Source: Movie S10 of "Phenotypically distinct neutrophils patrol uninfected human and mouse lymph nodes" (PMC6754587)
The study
The authors use flow cytometry, confocal imaging and intravital two-photon microscopy to study neutrophils in mouse and human lymph nodes, at rest and after stimulation, including with IgG immune complex (antigen bound by antibody).

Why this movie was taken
It belongs to the in vivo immune complex experiments. Immune complex was generated locally by giving a mouse anti-phycoerythrin (anti-PE) antibody intraperitoneally and PE under the skin of the hock, so that complex forms in the draining lymph node. The popliteal lymph node was then imaged in the living mouse. Green is most likely GFP-labelled neutrophils (LysM-GFP mouse) and red most likely the PE immune complex; the caption states neither the genotype nor these two colours. Green and red overlapping in the view appear yellow. Single panel: a tilted 3D rendering of a 60 µm Z stack in a white box. Printed clock (h:min:s) from 0 to 19 min 20 s; about 36 distinct time points. Scale bar 15 µm.

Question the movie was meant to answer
How do neutrophils behave in a lymph node where immune complex has formed, and how does their signal relate to that of the complex over time?

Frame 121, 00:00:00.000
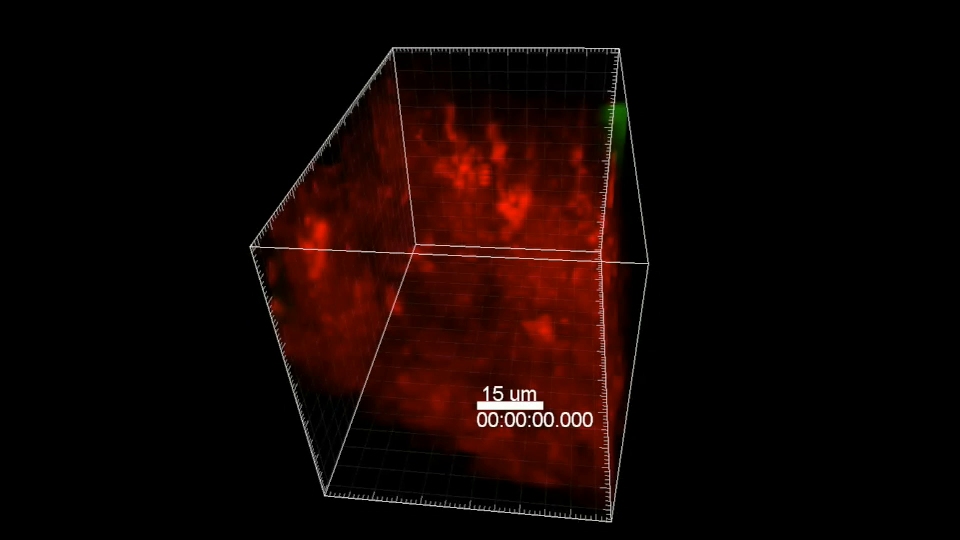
The popliteal lymph node filters lymph from the hock, so PE injected there drains into it and meets anti-PE antibody arriving from the blood, forming IgG immune complex inside the node. With the same kind of anti-PE and PE injection, subcapsular sinus macrophages first take up PE complex, then follicular B cells pass it to follicular dendritic cells [PMC5418465]. Neutrophils, which are scarce in resting nodes, can enter through blood vessels or lymphatics, crawl at several micrometres per minute, and bind IgG through Fcγ receptors, which can trigger uptake. The experiment asks whether neutrophils in a complex-laden node contact the complex, pick it up and carry it.

At time zero the antigen is already in place. The PE signal pervades the imaged tissue as a dim haze, with brighter, irregular, partly branched patches roughly cell-sized. These patches are probably complex concentrated on or in resident cells such as macrophages or follicular dendritic cells, though no marker identifies them, and the haze could include unbound PE or tissue autofluorescence. PE fluorescence alone does not show that antibody is bound.

Neutrophils are nearly absent: a single GFP signal sits at the edge of the volume, cut off by its boundary, with no overlap with PE. The authors label GFP as neutrophil; if this is LysM-GFP, other myeloid cells also express it, more weakly [PMC4401519]. The tissue between the bright deposits holds no obvious neutrophil, so this serves as the baseline for any arrival or uptake.

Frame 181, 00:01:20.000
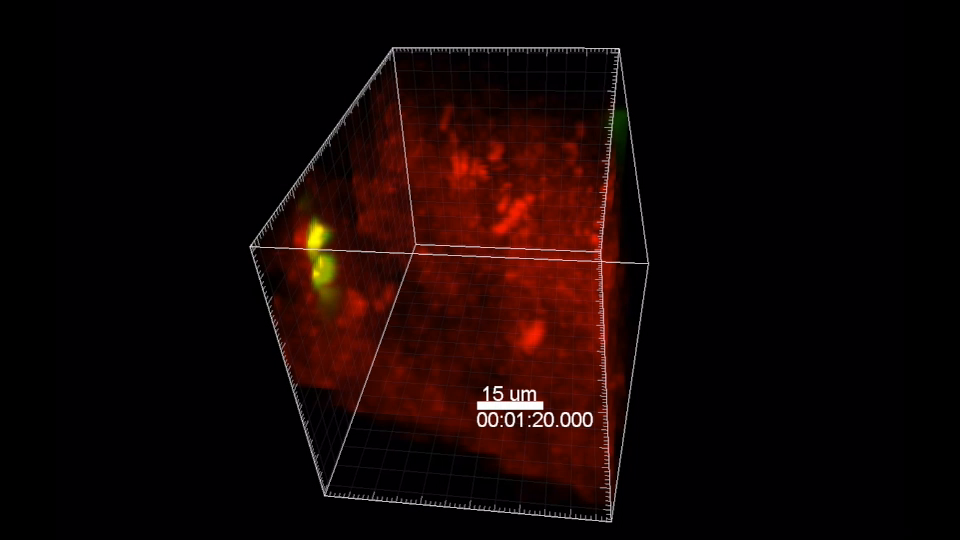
Neutrophils have now reached one of the sites where complex is concentrated. Between 40 s and 1 min 20 s, two rounded GFP bodies, each roughly 5–6 µm across, appear where an elongated PE deposit had lain alone. They are either two neutrophils in contact or two lobes of one stretched cell. No approach track is visible, so they probably crawled in from just outside the volume or along its depth within one sampling interval; a slight tissue shift could also have brought them into view.

PE and GFP coincide strongly in the upper body, while the lower one is mostly GFP with brighter overlapping spots on one side. The authors' rendering adds a separate signal for PE lying within neutrophils, and the strongest overlap carries it, so this is more than two things stacked along the line of sight. That fits complex bound through Fcγ receptors or newly engulfed, but the upper body occupies the deposit's own site, and a neutrophil pressed against PE closer than the imaging can resolve would be marked too. If the overlap later moves with the cell, carriage becomes more likely. The other large deposits remain without neutrophils, and the original edge cell fades.

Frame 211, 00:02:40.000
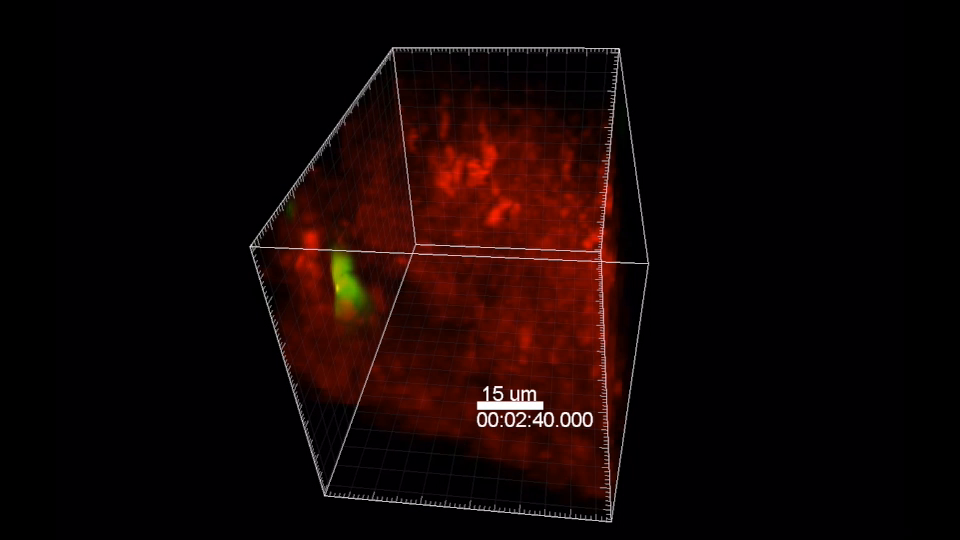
The neutrophils shift off the deposit within 80 s, and the PE marked within them is seen and then almost lost. The GFP pair moves about 8–9 µm away from the deposit, roughly 6–7 µm/min in projection, within the usual range for crawling neutrophils. By 2:40 it forms a connected, elongated body, and PE deposit is again visible on its own where the pair first appeared.

At 2:00 several strongly overlapping patches lie within the cluster, already beside rather than over the deposit, which favours PE bound to or inside the cells and moving with them. By 2:40 only a tiny bright spot on one flank and a dim mixed zone at the far end remain. Forty seconds is probably too short for digestion to erase that much PE. PE-rich cells leaving the volume, a shift in depth, or release of surface-bound complex are likelier. Another deposit on the far side of the volume fades out with no neutrophil nearby, so tissue shift or a change in the resident cell may also contribute.

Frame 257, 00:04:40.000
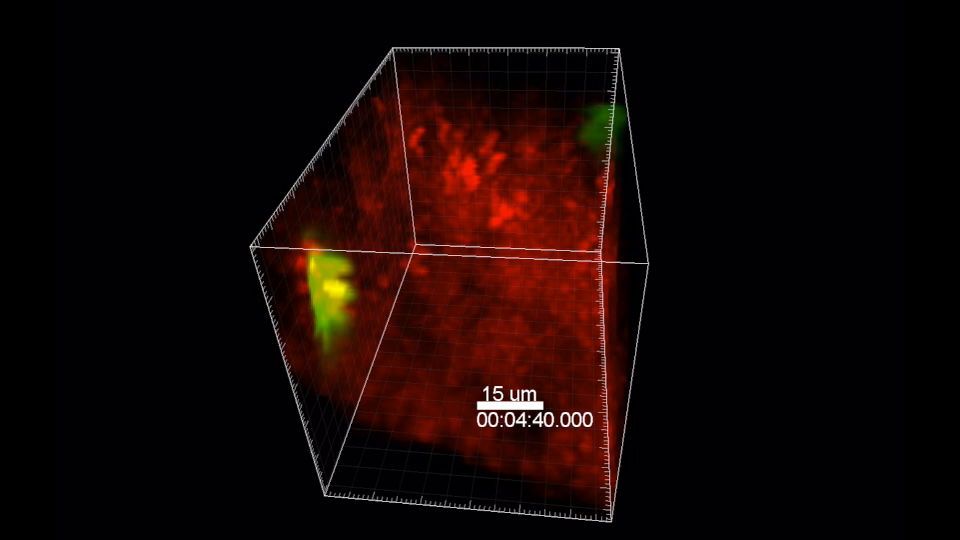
Neutrophils are accumulating at the complex deposit. At 3:20 GFP is again at the deposit, about 9 µm back from the elongated body of 2:40, so those cells returned or others took their place. A compact body about 4–5 µm across, strongly positive for both GFP and PE, lies against the deposit, with a dimmer GFP region beyond it. By 4:00 the signal is a chain of lobes along the volume's edge, and by 4:40 a broad mass about 11 by 20–25 µm, several times the outline of single neutrophils in the study's other node recordings. Several cells have probably gathered, entering from outside the volume. Neutrophils elsewhere swarm using signals such as LTB4 [PMC7372224]; whether that happens here is a guess.

The brightest PE overlap sits beside the deposit at 3:20 and 4:00, then inside the mass at 4:40. This fits complex bound or engulfed and carried, but different loaded cells could account for each position. Stretches of strong GFP with little PE make simple bleed-through less likely, though GFP is displayed at its ceiling, so the brightest cells cannot be compared. A separate, dimmer neutrophil signal enters at the opposite edge without clear PE, so uptake is not uniform.

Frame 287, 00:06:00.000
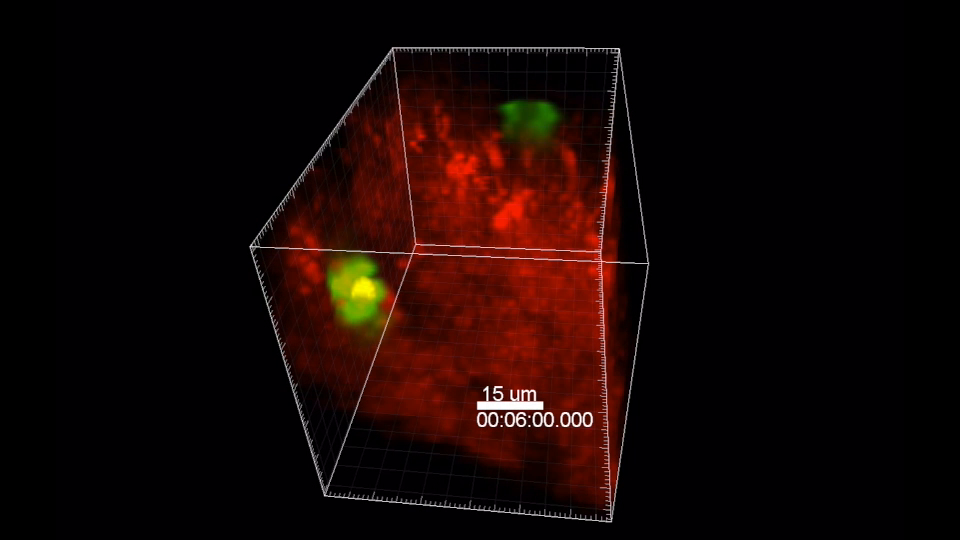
The neutrophil cluster now moves off the deposit as a compact group and takes PE with it, the strongest evidence for carriage so far. Over 80 s the presumed LysM-GFP mass and its brightest PE overlap both shift about 6 µm in the same direction, while the PE deposit is left behind and the large deposits elsewhere barely move, so tissue drift is an unlikely cause. At 5:20 the overlap is several clustered patches; by 6:00 it is mainly one rounded spot, about 5 µm across, surrounded by mostly GFP signal. Complex gathered into phagosomes would fit, but so would one PE-loaded cell among less-loaded neighbours, or PE held between cells, which this projection cannot separate.

The dimmer neutrophil, still cut by the volume boundary, moves inward about 17 µm, mostly in the last 40 s. That is near 20 µm/min, fast for crawling, so a second cell replacing the first is possible. It shows no clear PE, suggesting that entering this tissue does not by itself load a neutrophil.

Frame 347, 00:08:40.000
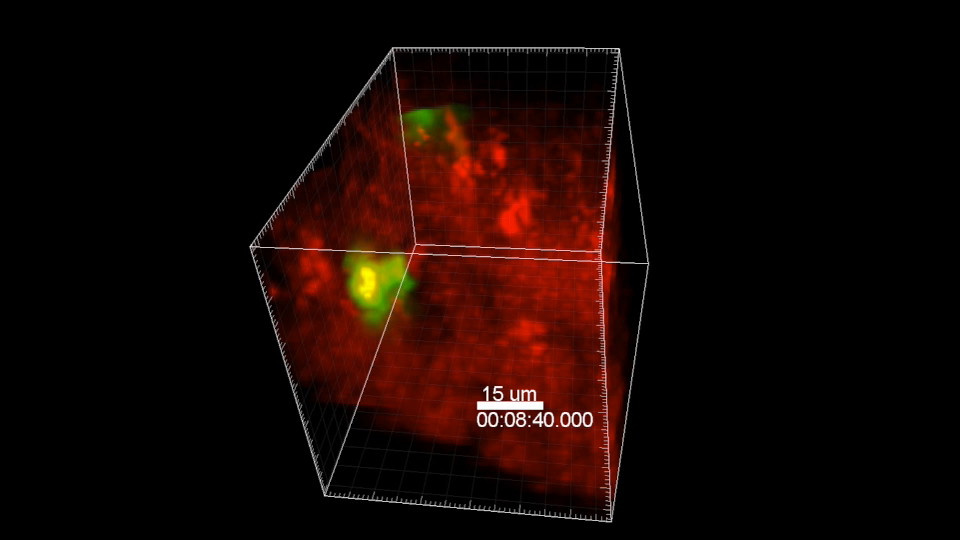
The neutrophil group has nearly stopped, netting about 5 µm in 160 s, and the PE associated with it is being rearranged. The single overlap spot becomes two by 6:40, gathers on one side at 7:20, swells to a patch roughly 7 by 9 µm at 8:00, then shrinks to a core surrounded by mostly GFP signal. Jostling cells with unequal PE loads, or moving phagosomes, could produce this. The 8:00 peak is not good evidence for rapid uptake and loss, since its straight edge suggests a PE-rich cell cut by the volume boundary.

The dimmer neutrophil travels about 22 µm along the tissue edge, near 8 µm/min, a normal crawling speed. It stretches toward a PE deposit at 8:00, and by 8:40 small PE spots and a mixed strand coincide with its signal, the strand rooted in the deposit. None of this PE is marked as lying within the cell, so it may be first contact, or a cell passing in front of or behind the deposit. A PE patch that had faded out by 2:40 is back by 6:40 at nearly the same site, with no neutrophil near it either time. Complex held by a resident cell that moves in and out of view, or a depth shift of the tissue, would do this.

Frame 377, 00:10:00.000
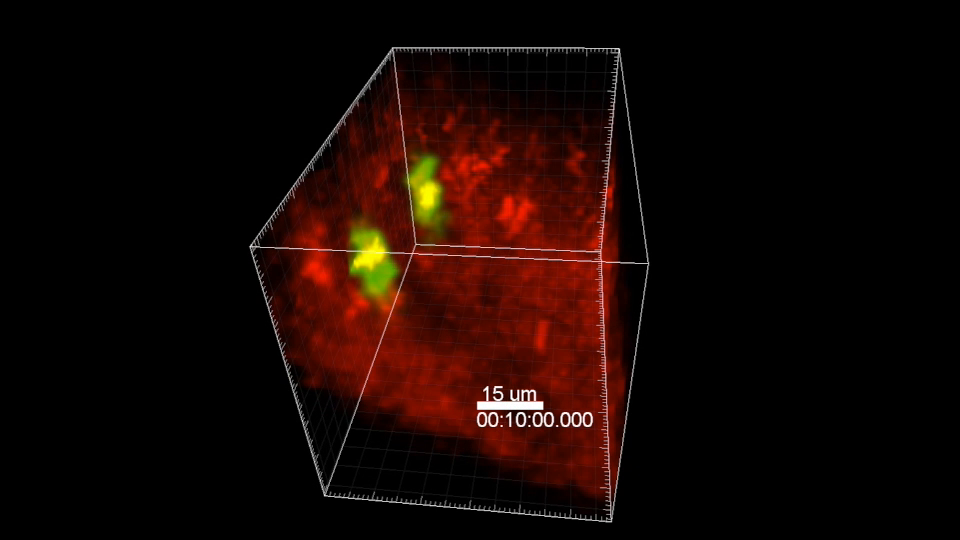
The second neutrophil now carries a strong PE signal of its own, supporting the possibility of pickup raised at 8:40. By 9:20 it has left the mixed strand beside the PE deposit and become an elongated body about 18 µm long, with diffuse overlap and only small bright spots. By 10:00 it has moved another 9 µm or so (about 14 µm/min) and contains a compact overlap spot roughly 5 by 7 µm. No bright deposit had been visible at that site, so a cell simply passing over fixed PE is less likely. Newly bound complex gathered by Fcγ-receptor uptake would fit, but rotation of PE already aboard or a second, loaded cell would too.

The first group moves only about 5 µm and narrows. Its PE core fragments at 9:20 and broadens by 10:00, while one GFP lobe stays nearly PE-free, consistent with unequal loading. The separate PE patch noted at 8:40 shrinks to a thin rod, weakening its reading as a stable resident phagocyte.

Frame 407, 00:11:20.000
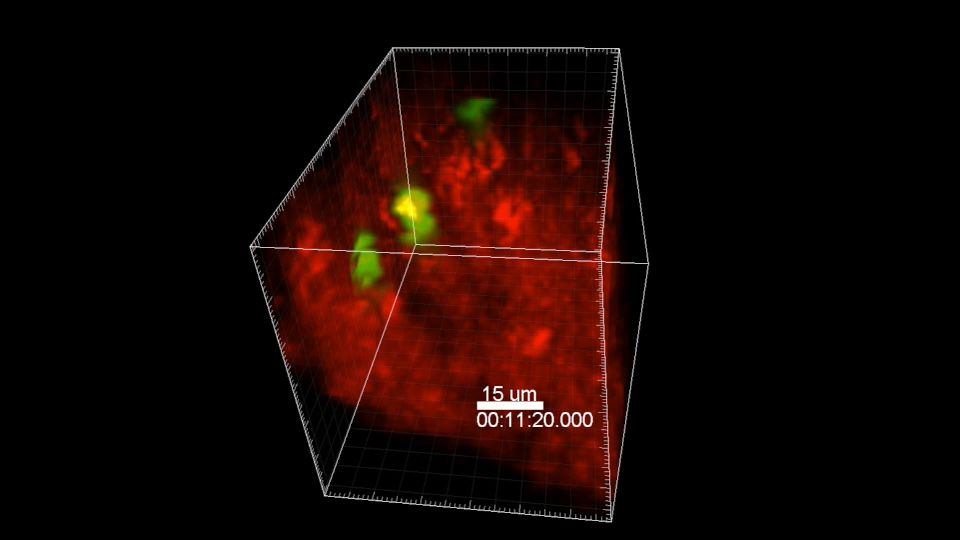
The two neutrophil groups now differ sharply in the complex they carry, which supports unequal loading between cells. The second neutrophil keeps its compact PE overlap through both intervals, and that spot shifts about 5–6 µm with it, near 4 µm/min. Its PE stays to one side while another lobe is mostly GFP, so this is either polarised cargo in one cell, such as a phagosome, or a loaded cell beside a less-loaded one.

The first group loses its bright PE core by 10:40 and is a smaller body about 7 by 12–14 µm by 11:20, with no PE above the surrounding haze. Digestion in 40 s is implausible; a PE-loaded cell probably left through the volume boundary, where the mass is cut straight, though shedding is possible. Bright GFP without PE here makes simple bleed-through less likely, but GFP shown at its ceiling keeps this from being decisive.

A dim third neutrophil appears by 11:20 next to a branched PE deposit, without clear overlap. The thin PE rod broadens again with no neutrophil there.

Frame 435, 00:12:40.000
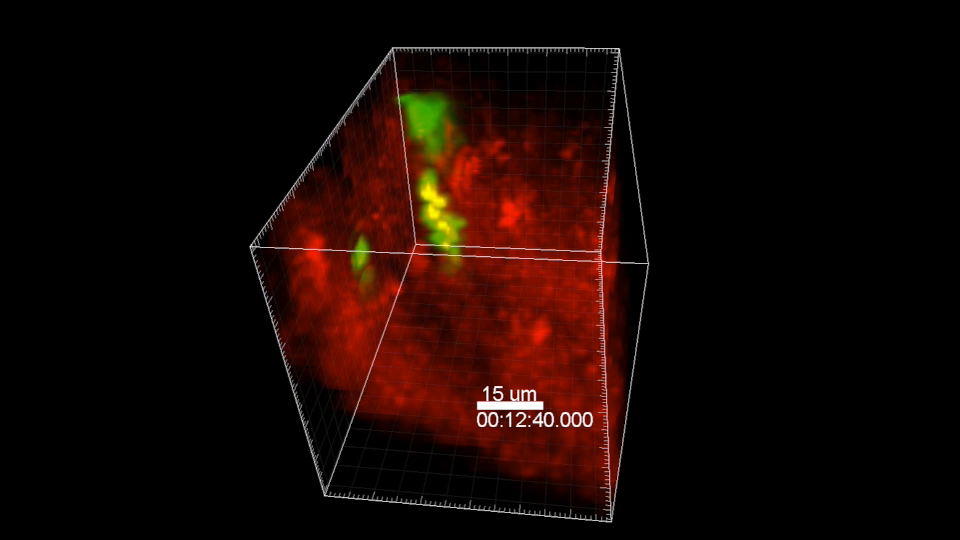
The complex carried by the second neutrophil is not a stable single cargo. At 12:00 this neutrophil, or a pair, bends into an arch about 14 µm across. Its bright PE core is gone: no PE is marked within it, and the faint signal along the arch is no stronger than the surrounding haze. A PE-rich strand lies at the base of one arm but is not marked as inside the cell, so it may be resident deposit. By 12:40 the GFP signal is a chain about 23 µm long, with several bright PE spots strung along it. Separate PE-containing phagosomes lining up in stretched or queued cells would fit. Neither digestion nor new uptake is likely to account for both the loss and return of PE in 40 s each way, so loaded cells turning, shifting in depth or being replaced is likelier.

The third neutrophil brightens beside the branched deposit, with a mixed zone where they meet. By 12:40 a larger GFP body lies about 11 µm away, mostly PE-free (near 17 µm/min if the same cell), so contact need not mean loading. The first group nearly vanishes at 12:00, then a smaller body appears close by, probably through movement across the volume boundary.

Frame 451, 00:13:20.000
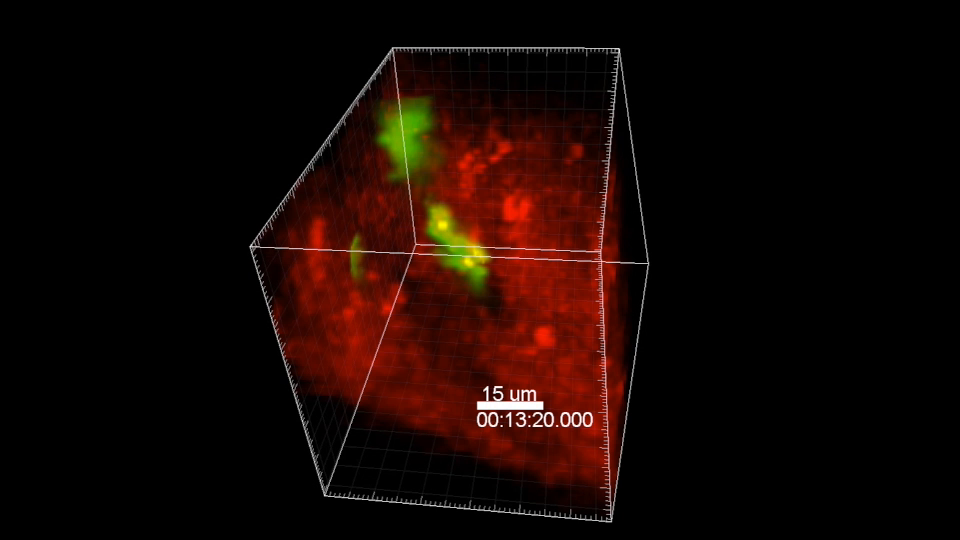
The PE-carrying neutrophils are crawling on through the tissue and bringing complex with them. In 40 s the chain advances about 9 µm (near 13 µm/min in projection) at a similar length of roughly 23 µm, while PE deposits shift only 1–3 µm, so this is active crawling rather than drift. Its row of PE spots becomes two foci about 10 µm apart, one near the rear and a cluster toward the front, joined by mostly GFP signal. That spacing suits two loaded cells moving in tandem, though one stretched neutrophil with separate phagosomes is possible. The leading tip is almost PE-free, perhaps because an actin-rich front excludes engulfed cargo.

The large neutrophil body shifts about 6 µm away from the branched deposit, broadens and still shows only PE flecks, strengthening the case that proximity does not ensure loading; its size, about 12 by 18 µm, suggests more than one cell. The first group thins to a sliver, probably leaving through the volume boundary.

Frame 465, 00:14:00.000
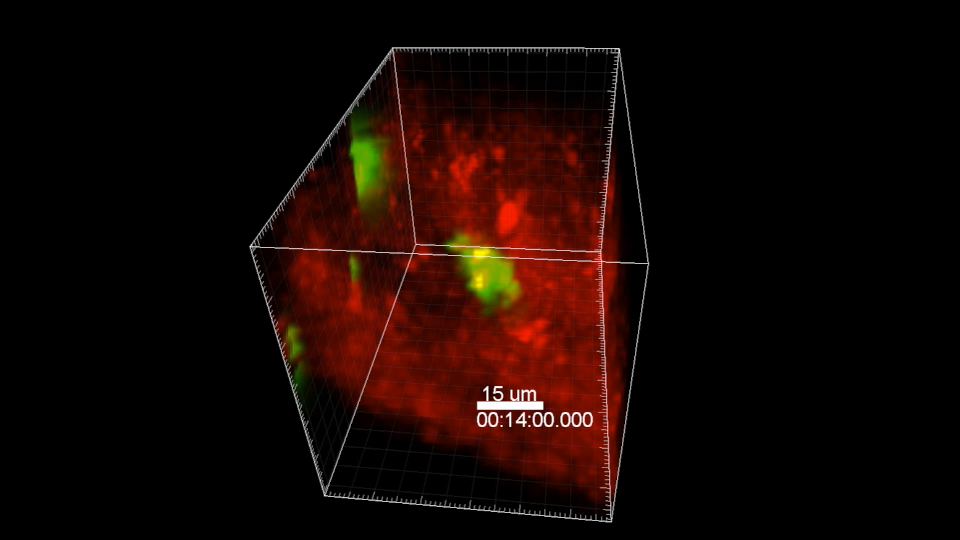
The PE-carrying neutrophils keep crawling but bunch up as they go, and the complex travels with them. Their centre advances about 8 µm in 40 s (near 12 µm/min), while the elongated chain becomes a broader body with a thin trailing lobe. If the two PE foci are the same ones, the rear focus gained about 11 µm and the front one about 5 µm, narrowing their gap from 10 to 6 µm. That fits a trailing cell catching up with its leader, or one stretched neutrophil retracting its rear. Both foci survive the shape change, favouring bound or engulfed complex over chance overlap. The trailing lobe, like the front, is now mostly PE-free, which weakens my suggestion that only the front excludes cargo.

The large neutrophil body moves about 11 µm in a diverging direction, still nearly PE-free, and is now cut by the volume boundary. Nearby deposits shift 1–3 µm, too little to explain either movement. New neutrophil fragments appear at another edge, probably separate arrivals.

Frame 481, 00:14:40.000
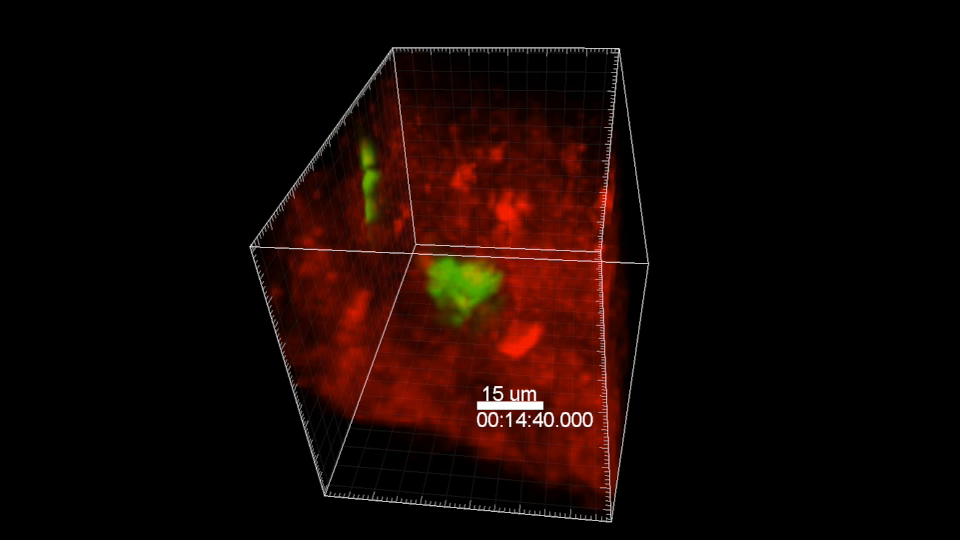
The PE-carrying neutrophils round up, slow and double back, and their bright complex signal is lost from view. The elongated group becomes a broad, lobed mass about 17 by 15 µm, probably two or more cells packed together. Its centre moves about 6 µm in 40 s (near 9 µm/min), partly back toward the side it came from. Both bright PE foci disappear: no PE is marked within the cells, and the faint signal over them hardly exceeds the haze around them. Digestion or quenching is unlikely this fast; loaded cells rotating, sinking beneath mostly GFP-positive neighbours or leaving the group would fit better. This loss weakens my case at 14:00 that the foci were stable cargo.

The PE deposit beside the group becomes a compact, bright wedge about 10 µm long. Release from the neutrophils is possible, but the deposit was already there and lies about 17 µm from the nearer focus, so a change in the resident structure or its depth is likelier. Other deposits also change shape and shift 1–2 µm.

The large PE-poor body thins to a three-lobed sliver at the volume boundary, and the other edge fragments vanish, probably through exit.

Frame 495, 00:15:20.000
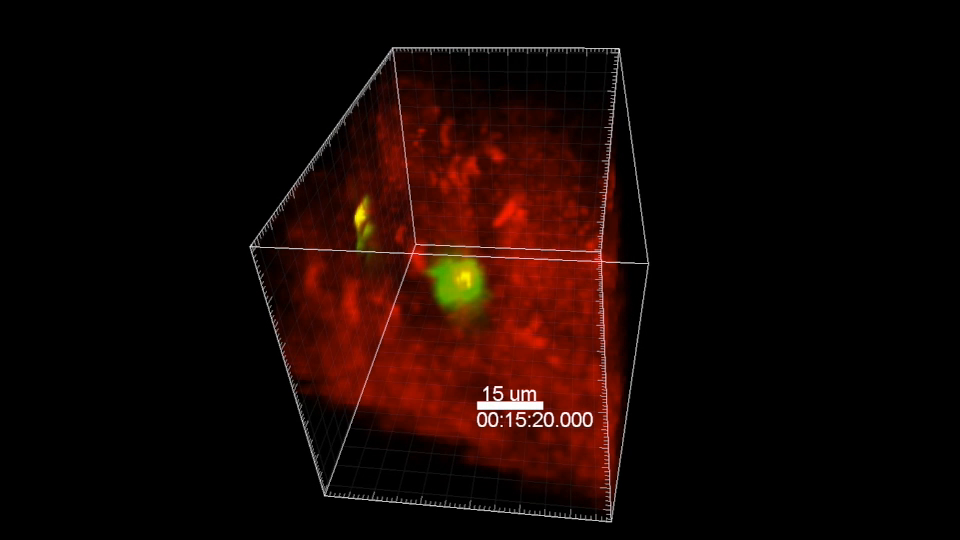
The neutrophil group has almost stopped and compacts into a rounded body about 13 µm across, its centre shifting only 1–2 µm in 40 s, and a concentrated PE signal returns inside its outline. A bright overlap focus about 3–4 µm wide now sits off-centre within mostly GFP signal, so the loss I described at 14:40 was probably temporary concealment, by rotation or a change in depth, and not loss of cargo. Complex gathered into a phagosome or phagosome cluster would fit, as would a loaded cell turning back into view; fresh uptake is possible. A short protrusion points toward a small PE strand nearby, perhaps probing it.

At the volume boundary, the PE-poor sliver is replaced about 10 µm away by a smaller body with one strongly PE-positive lobe. That is near 15 µm/min if it is the same cell, but a different, loaded neutrophil entering is likelier.

The bright PE wedge fades with no neutrophil touching it, and other deposits also change shape, so neutrophil removal is not needed to explain its loss.

